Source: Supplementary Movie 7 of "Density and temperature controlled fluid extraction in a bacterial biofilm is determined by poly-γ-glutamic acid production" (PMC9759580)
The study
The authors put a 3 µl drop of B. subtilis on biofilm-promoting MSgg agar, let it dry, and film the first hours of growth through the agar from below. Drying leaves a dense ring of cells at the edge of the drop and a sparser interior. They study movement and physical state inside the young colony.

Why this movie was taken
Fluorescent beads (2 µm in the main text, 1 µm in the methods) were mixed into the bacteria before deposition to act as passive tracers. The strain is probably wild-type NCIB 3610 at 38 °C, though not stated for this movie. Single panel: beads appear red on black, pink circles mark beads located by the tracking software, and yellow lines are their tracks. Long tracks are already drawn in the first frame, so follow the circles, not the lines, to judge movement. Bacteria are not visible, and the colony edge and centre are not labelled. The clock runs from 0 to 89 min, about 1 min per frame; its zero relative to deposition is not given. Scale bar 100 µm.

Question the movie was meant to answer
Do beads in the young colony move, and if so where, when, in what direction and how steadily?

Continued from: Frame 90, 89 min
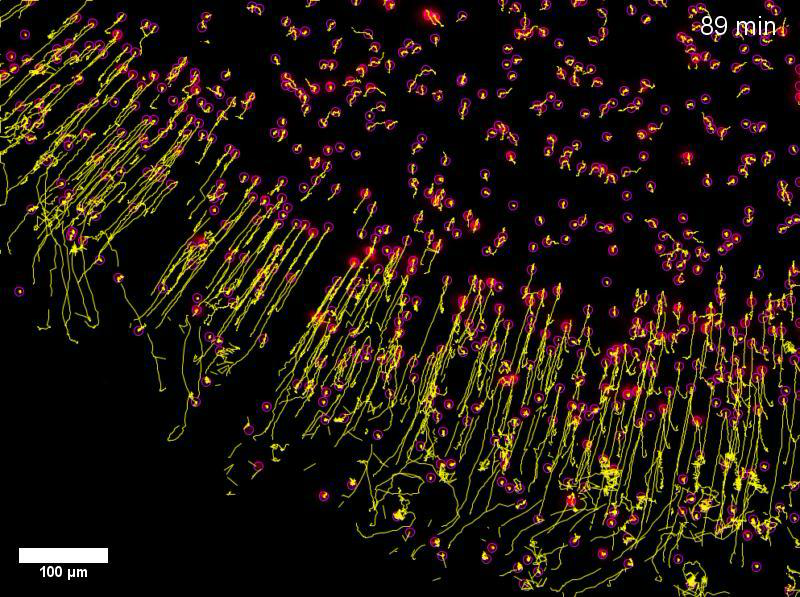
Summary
In the young colony, one set of beads is carried from the outer edge toward the interior, while neighbouring beads stay stuck. Cells are unseen, so edge and interior are inferred from bead distribution. By 12 min, beads in the outer rim creep inward at about 1-2 µm/min. From about 21 to 47 min they travel steadily at roughly 2-3.5 µm/min, fastest near 27-32 min. A few at the margin run obliquely at up to about 7 µm/min, and the margin empties of mobile beads. Neighbours move together and pass fixed beads, which suggests a fluid or fluid-rich cell suspension moving through or over a denser layer. From about 31 min the moving zone spreads inward: a minority of previously still beads set off in turn, reaching the inner rim by about 60 min. The stream slows to about 1-1.7 µm/min by 62 min, near 0.5 µm/min by 82 min and has almost stopped at 89 min, the innermost travellers last, without collective backflow. Interior beads only creep a few micrometres in unrelated directions. A few beads still wander erratically at the edge, where swimming cells probably stir remaining liquid. What drives and ends the stream is unknown.

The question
The movie answers this well for the beads. They move mainly in the rim, inward and roughly radially, with steady steps that almost never reverse and net shifts of up to about 100 µm or more. Comparing 0, 27 and 47 min shows the margin losing mobile beads; 62 and 89 min show them slowing and collecting at the inner ends of their tracks. Interior beads do not share this flow: over the whole recording most shift 2-9 µm, a few about 15 µm, with no common direction. Motion at the margin is less orderly: some beads move obliquely, and late ones jump back and forth (about 73-89 min). The movie does not show whether cells travel with the beads, at what height transport occurs, or its cause. Timing relative to deposition is also unknown.

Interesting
1. Fixed and travelling beads lie side by side, and many travellers look blurred. The rim may have a mobile layer above cells or beads held against the agar. Coexistence is certain; layering is a guess. Confocal stacks with fluorescent cells and beads would test it.

2. Still beads are freed progressively deeper in the rim, several while the nearest traveller is still 40-75 µm away, so mobilisation can run ahead of the travelling beads. A wetting front could do this, or a push passed through the cells. I am confident of the late starts and less sure of the cause. Inward flow at a *B. subtilis* colony edge has been attributed to a matrix-polymer gradient (PMC4613199), and another movie of this study labels fluid entering the ring, though on its own clock. Comparing *eps* (exopolysaccharide) and *srfA* (surfactin) mutants, or altered agar water content, while imaging cell density could separate these.

3. Erratic motion persists in and just outside the drained edge after inward transport fades, so stirring and bulk flow may have different causes. I am moderately sure of the motion, but few beads show it and tracking is intermittent. Faster imaging of labelled cells, with a *hag* mutant lacking flagella, would test whether swimmers cause it.

